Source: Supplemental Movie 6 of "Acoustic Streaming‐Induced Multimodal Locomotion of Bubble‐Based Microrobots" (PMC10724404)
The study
The authors 3D-print L-shaped polymer microrobots, each with two 30 µm spherical cavities that trap air bubbles and open through small orifices. A piezoelectric transducer sends sound waves into the fluid chamber; the bubbles oscillate and drive streaming flow. The authors test movement, flow, mixing, particle handling and effects on cells.

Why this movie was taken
It belongs to the tests of active microrobots on cancer cells. The robots are anchored and run at high flow rates among suspended human cells (SK-BR-3 breast cancer line in the methods; one sentence of the text says HUVEC). Live stain is green, dead stain is red; the robots also show in both channels. The opening layout is bright field (top left), red channel (top right), green channel (bottom right) and a text panel (bottom left). Later there is a single bright-field close-up labelled 1/2 X, apparently playback speed. Scale bars 100 µm. No clock is printed; tests used 2, 5 or 7 min of actuation, but which applies here is not stated.

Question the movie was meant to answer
What, if anything, happens to the position, shape and staining of cells near the microrobots when sound is applied?

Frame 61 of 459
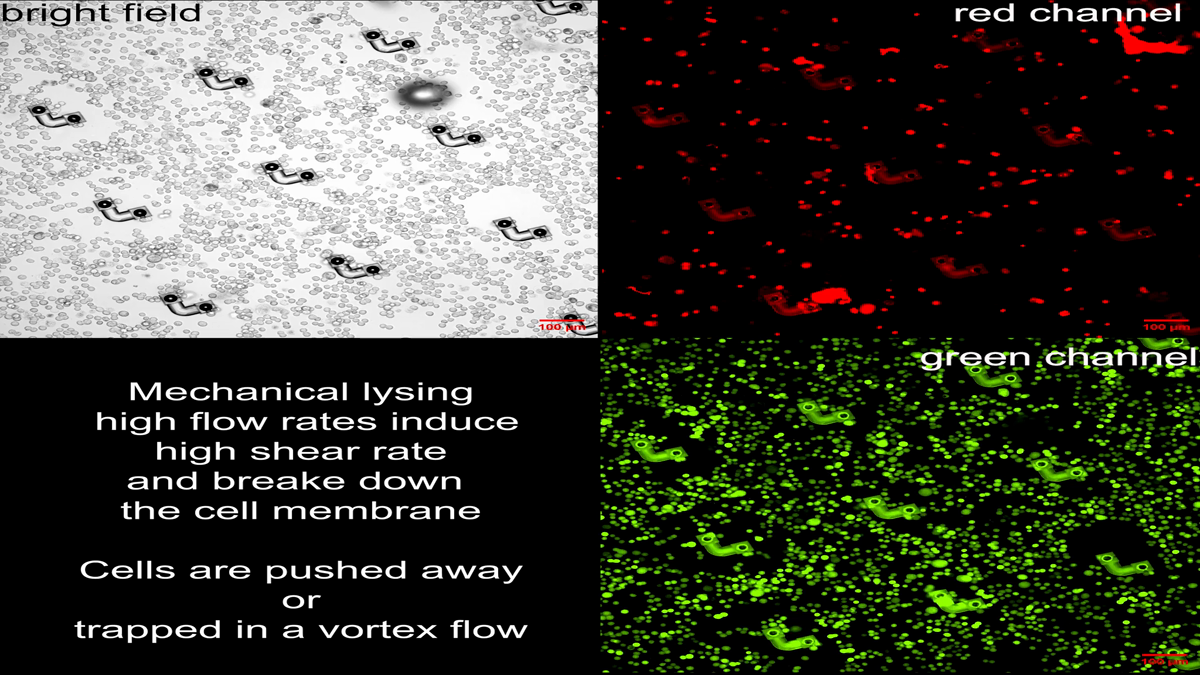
The system is a suspension of human cancer cells, reportedly SK-BR-3, lying among anchored microrobots. Detached from a substrate, each cell is rounded by the tension of its actin cortex, and its plasma membrane is the barrier under test. In a typical live/dead assay, esterases in living cells trap the live dye behind an intact membrane, while the dead dye enters only through a breached one and binds nucleic acid; the exact dyes are not named here. The robots' trapped air, dark in each cavity, should pulsate under sound and drive streaming. Such flow could carry cells away, hold them in vortices, or stretch membranes until they tear. Isolated lipid bilayers break at only 2-4% area strain, but plasma membranes carry stored area and can often take apparent expansions above 50% [PMC8564416], so strong flow need not mean rupture. The caption's "mechanical lysing" is the authors' claim, still to be tested.

At this point most cells look round and intact, singly or in small clusters, and most retain the live stain. A scattered minority already carries the dead stain, with large stained masses beside two robots, probably clumped dead cells or debris. The robots' own signal says nothing about death. A cell-free zone borders one robot and smaller gaps flank others, perhaps from earlier streaming or uneven settling; one frame cannot show whether sound is on.

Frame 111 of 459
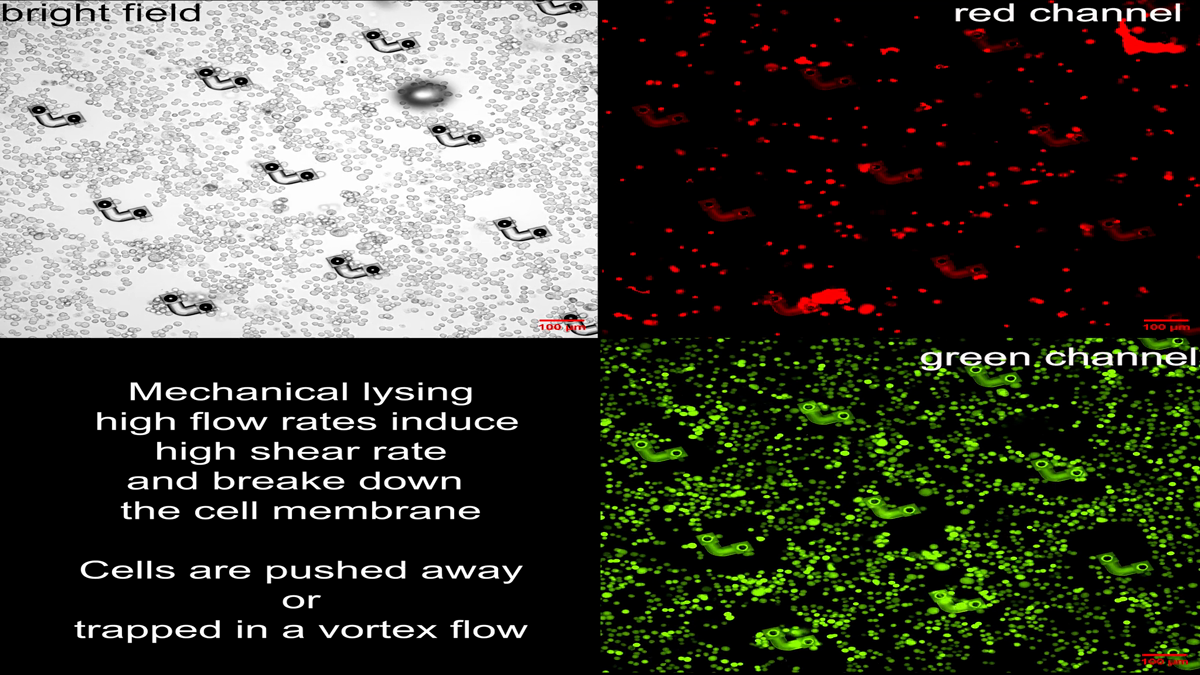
Local flow around the anchored robots is now rearranging nearby cells, which makes it likely that the bubbles are being driven. Movement between successive frames is about ten times commoner within roughly 125 µm of a robot than farther away, as expected of streaming that weakens with distance and not of chamber-wide drift. Beside the central robot a cell-poor gap opens partway through the interval, its widest empty circle growing from about 20 to 45 µm in radius, while swept cells pile into small clumps at its rim. The large rounded clearing beside another robot keeps its size, so it probably formed earlier.

Flow also gathers cells. At the lowest robot a loose group of about a dozen live-stained cells drifts in, docks against the outer flank of one cavity and stays there, while blurred cells move past at another depth. Dead-stained material is carried too: at the central robot it moves from one flank of a cavity to its inner side and later lies at the flank again, though it may not all be the same material. Small stained bodies also appear at another robot's end. Because all of these may have been carried there, they do not prove fresh rupture. Most cells retain the live stain, and dead-stained cells show no clear field-wide rise. This interval shows both clearing and retention, but not lysis.

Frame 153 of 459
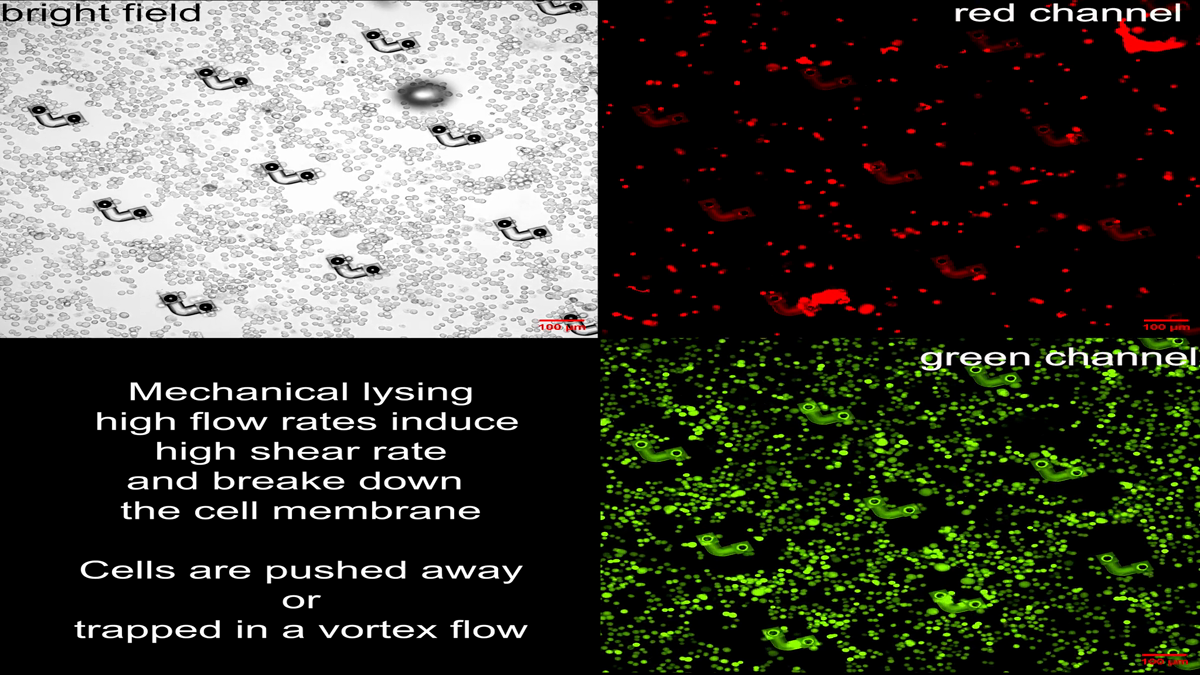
The driven cavity throws out the cells it had been holding. The docked group of live-stained cells at the lowest robot stays put at first, then within about four frames folds against the cavity, passes it and streams away as a blurred chain, and some of them settle as a small group beyond the cavity. Retention here therefore ends in sudden expulsion and not slow loss. The group that settles is still live-stained, so these cells came through without gross membrane failure, although a small leak would not show. Live-stained cells over the neighbouring robot come and go without a lasting loss, and late in the interval cells beside a third robot are abruptly swept into a ridge at the edge of its gap. Most of the distant suspension holds its place.

The two stains fade slightly and gradually together, probably from bleaching, and dead-stained cells do not increase. Dead-stained material keeps changing sides at one cavity of the central robot, which suggests trapping by a local recirculation.

The large dead-stained mass beside the lowest robot barely changes. It overlies only a faint grey haze in bright field, and moving features match in the two views to within about a frame, so poor timing does not explain that mismatch. It may be released, sticky nucleic acid with cell debris, which is nearly transparent; that remains a guess.

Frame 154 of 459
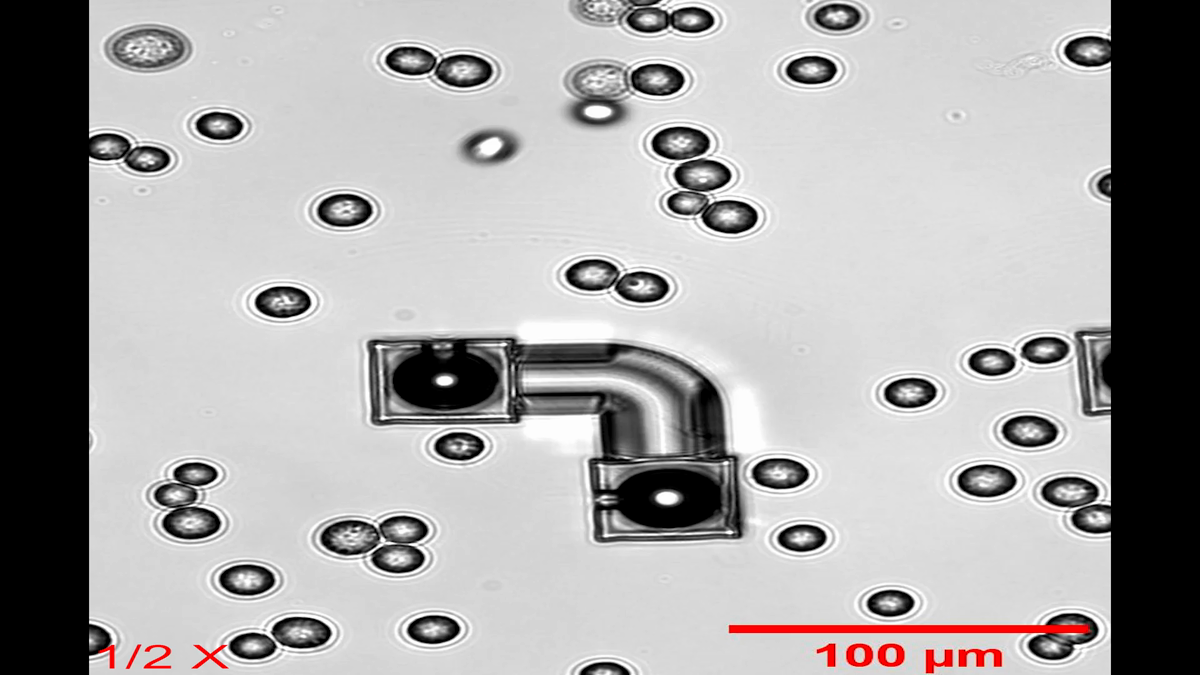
The movie cuts here to a close-up of one robot, so the sparser cells reflect a new view, perhaps a different sample, and not a response to sound. Most cells, including those beside both cavities, have crisp, strongly refracting edges and are about 15 µm across, as expected when an intact membrane holds in a protein-rich cytoplasm. Their shared oval outline is not shear deformation, because the spherical cavities look flattened the same way.

Two bodies between the robot and the pale cells differ from the rest: each is defocused with a bright centre, so they are probably cells suspended at another depth. One has a tilted, slightly elongated centre, which could be motion blur, so streaming may already be under way; one frame cannot settle that. The sharp cells close to the robot show no blur and are probably settled or weakly attached.

A few cells far from the robot are already pale and granular, and the one at the upper left is also larger, about 21 µm. They have probably lost membrane integrity, leaked protein and swollen, although focus could contribute and there is no stain here to check. Because they are present at the start of this view, only a bright-edged cell seen to fade or break apart would support new lysis.

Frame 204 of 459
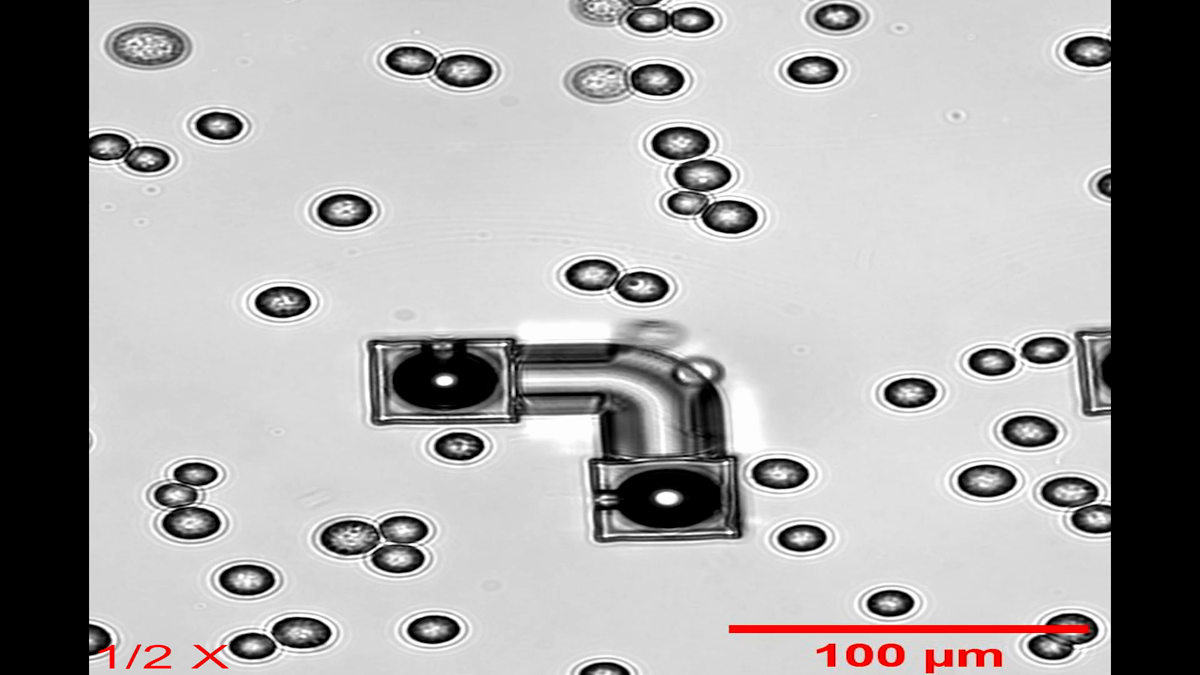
Flow is now carrying some material past the robot while most cells stay put, so cell height in the chamber probably determines exposure. Two blurred bodies, probably suspended cells, travel one behind the other past the four-cell chain and turn down toward the robot's bend. They overlap the chain without displacing it, so they are at another depth, and the chained cells' brief bright spots are optical overlap, not membrane damage. The leading body speeds up from about 3 to 12 µm per recorded image (each is shown twice) as it nears the robot, as expected if bubble-driven flow strengthens there, then slows to a few micrometres per image over the bend while the second body catches up. Both lose their bright centres over the arm, one looking like a ring and one very faint, probably from a change in depth and not lysis.

A third, fainter body comes in from the opposite side, streaks toward the left cavity and disappears at its wall, so the robot is drawing material from more than one direction.

The stationary cells keep crisp edges and the pale ones do not multiply. The large pale cell turns in place by roughly 20° without changing diameter, so it is probably loosely held and weakly stirred even though it does not travel. This interval shows transport without visible rupture.

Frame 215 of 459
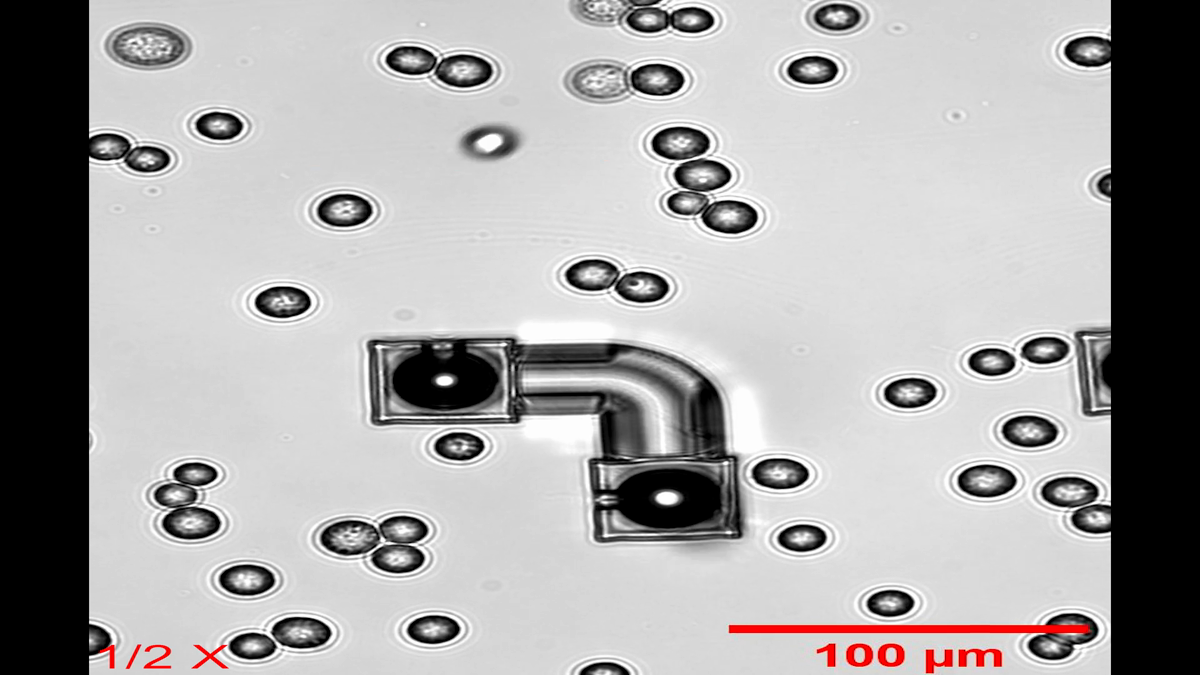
The driven bubble is probably drawing cells in along the robot's surface and throwing them out in a jet from its orifice. The fainter of the two suspended bodies slides along the arm toward the left cavity. In the next recorded image a streaked body lies beyond that cavity's orifice, and a faint arc beside the cavity marks the incoming path. One exposure has probably caught the same cell entering and leaving, although its passage over the cavity is too fast to see. That path is nearly 100 µm in one image, against about 4 µm on the slow outer curve it then follows. It slows, veers toward the four-cell chain and rounds up with a bright centre at almost the place where the second body began this view, as expected of a closed, recirculating vortex.

The streak is motion blur, so it does not show the membrane stretching. The recovered bright centre supports depth as the cause of the earlier fading, and this cell has not visibly fragmented, though a small membrane leak would not show. The other body takes a different route: it slides over the bend, passes the lower cavity, where it disturbs the light spot in the bubble, and starts to emerge beyond it as a defocused smudge. Streamlines therefore divide near the bend. Settled cells stay put and keep crisp edges, so streaming is strong here, but there is still no visible lysis.

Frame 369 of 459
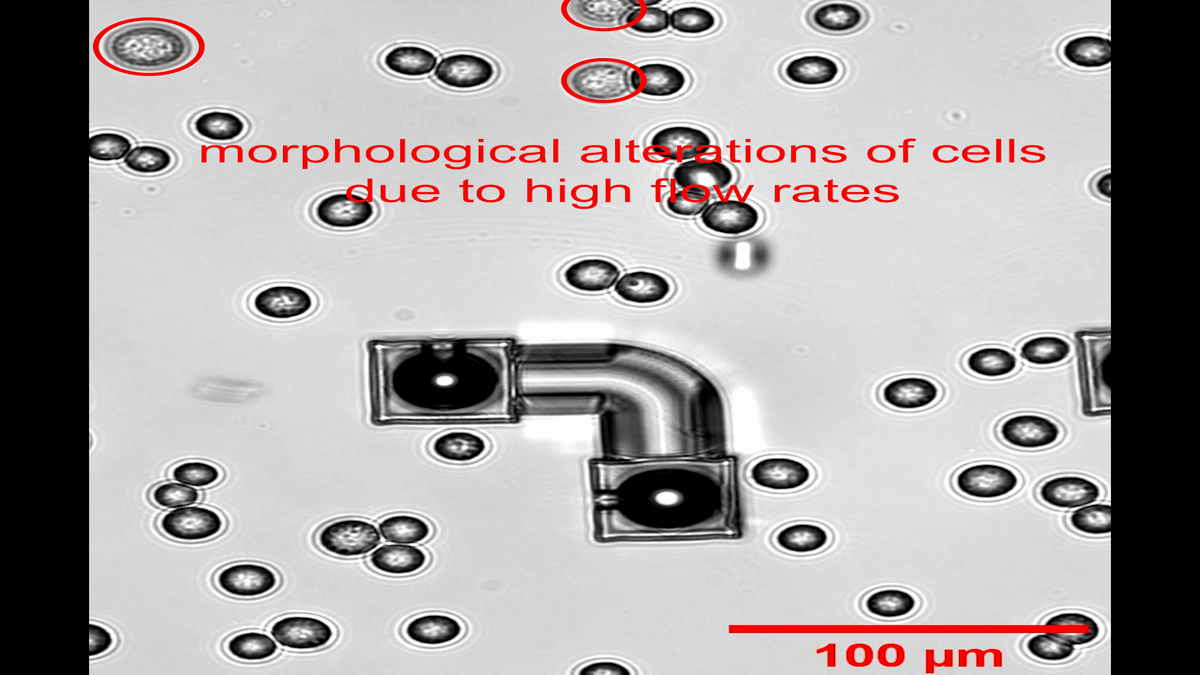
Cells do nothing new during this stretch. Playback stops on one image repeated from the earlier inbound passage, when the leading body had just passed the four-cell chain, the second lay over the chain, and the faint third body was streaking in toward the left cavity. The halted cells do not mean that flow stopped, and their reappearance on the inbound path is not another lap.

The authors circle three swollen-looking or pale, granular cells as altered by high flow. This appearance fits a breached membrane: protein leaks out, refraction falls and the cell may swell. However, all three were already pale when this view began, and a repeated image cannot show whether they have changed since. None is seen turning from crisp to pale. Earlier streaming may have damaged them, but so could detachment or handling, while cells beside the robot remain crisp-edged. Lysis by flow is therefore not demonstrated here.

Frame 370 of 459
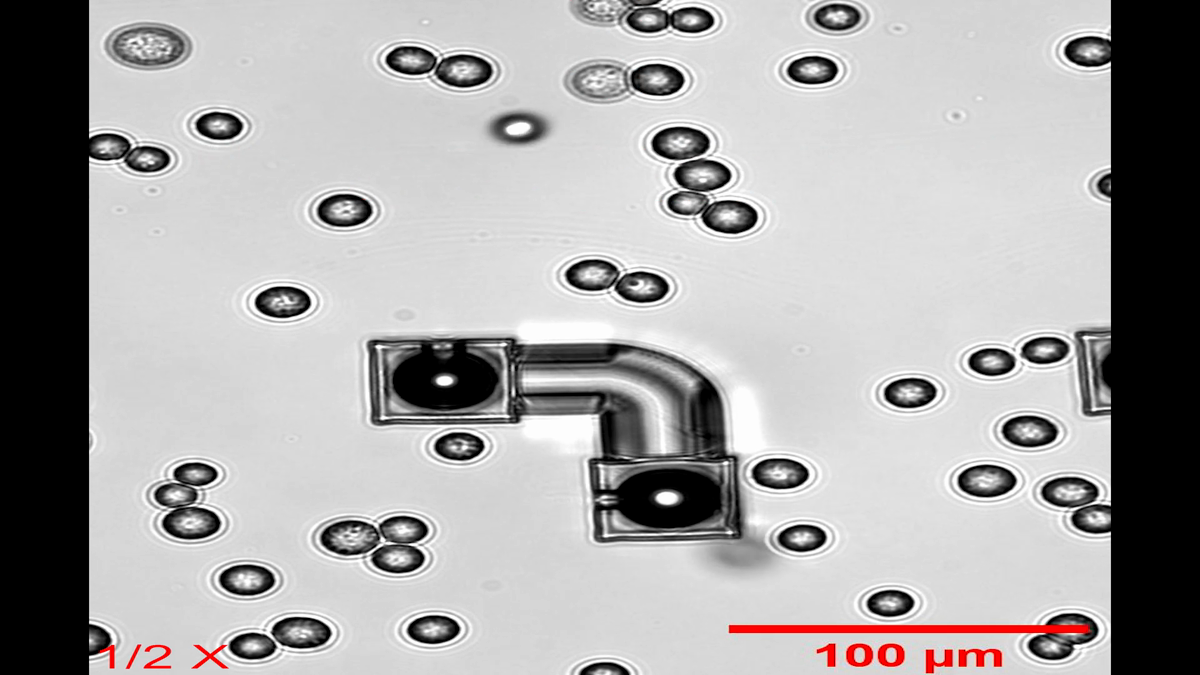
Cells do not respond in a new way here. The movie leaves the annotated still, which showed an earlier moment, and resumes about two recorded images after live playback stopped, so the suspended bodies' change of place within one frame is not a burst of flow. One body lies between the upper cell pair and the four-cell chain, rounded, bright-centred and scarcely streaked, about 8 µm farther along the slow outer curve it was following after the jet. The other has emerged farther beyond the lower cavity as a faint, defocused smudge, which fits its earlier route over the bend.

The body beyond the jet still looks whole, and it is probably an intact cell above or below the settled layer. Settled cells keep their positions and crisp edges, and the three pale cells look pale as before without their circles. Because the still came from an earlier moment, comparing it with this frame shows no effect of a long exposure, and lysis remains undemonstrated.

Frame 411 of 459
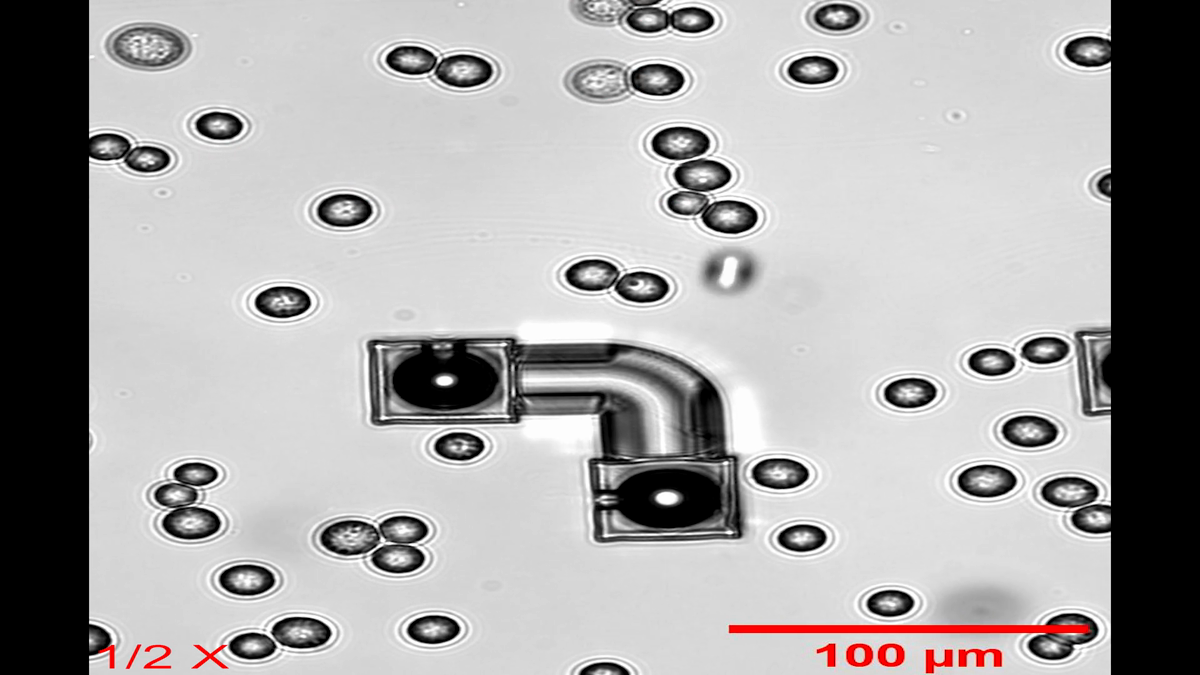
The driven bubble is sustaining a recirculating flow that turns an expelled cell back toward the robot. The suspended body beyond the left cavity drifts across the outer part of the loop at about 4 µm per recorded image, curves over the four-cell chain, then speeds up to 10-12 µm per image as it heads for the bend, its bright centre stretched by motion blur. This traces the return leg from the jet to the inbound path.

The other body, strongly out of focus and so probably at another depth, glides away from the lower cavity and slows from about 5 to 3 µm per image, as expected where streaming fades with distance. A third, very faint body emerges from the bend and drifts outward at about 3 µm per image. It is probably the one that vanished at the left cavity's wall, since a weak disturbance creeps along the arm between the two places. A fourth, also defocused, enters from the side beyond the left cavity. All overlap settled cells without moving them.

The traced body still refracts strongly after its probable ejection, so it has not visibly burst. Settled cells keep crisp edges. The large pale cell keeps turning slowly in place, but none of the pale cells swells or breaks apart, again showing transport without visible lysis.

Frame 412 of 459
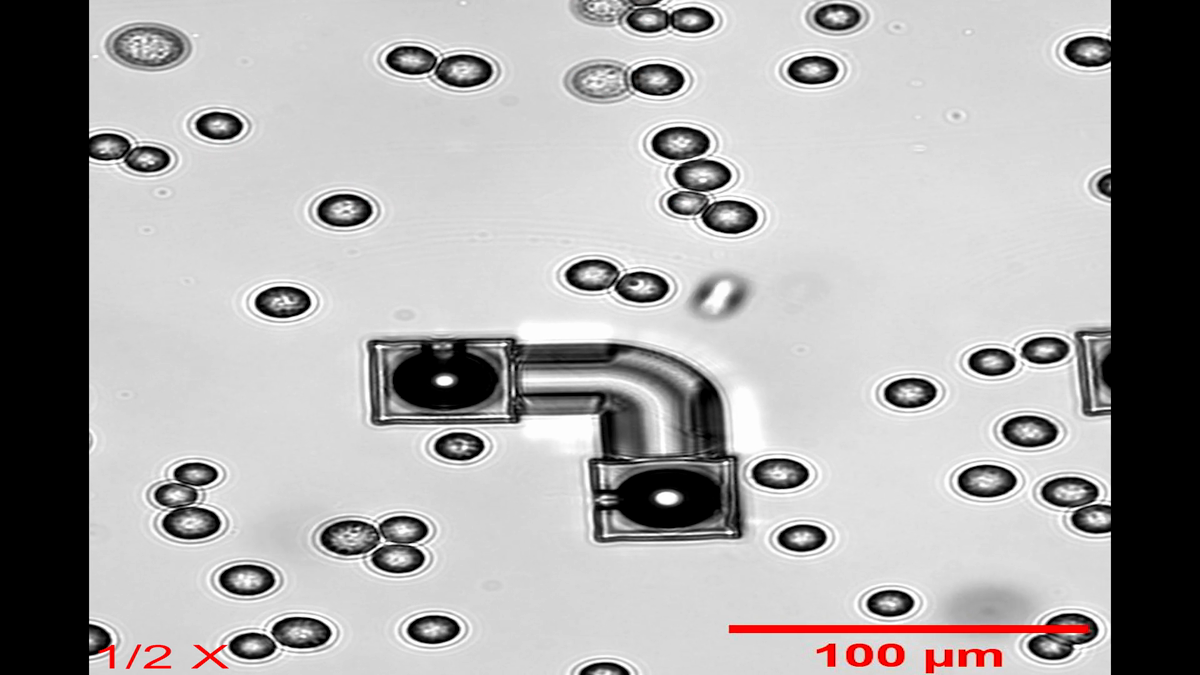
The streaming flow carries the suspended body, probably a cell, about 12 µm further along its inbound leg in one recorded image, or some four fifths of a cell diameter. Its path now bends toward the arm, just before the robot's bend. Its bright centre tilts to match the new heading, as expected of motion blur from a cell following curved streamlines. Blur could hide slight deformation, so this elongation is not evidence that shear is stretching the membrane. The centre stays strongly bright and the body stays whole, so it has not visibly burst.

The strongly defocused body on the far side of the robot moves only slightly, continuing outward, and the very faint one drifting out from the bend advances about 3 µm. The contrast still fits flow that is fastest near the robot, although the bodies' different depths also affect their speeds.

The settled cells, including those beside the lower cavity, keep their positions and crisp edges, and no pale cell visibly changes. One image step shows continued transport and no new damage.

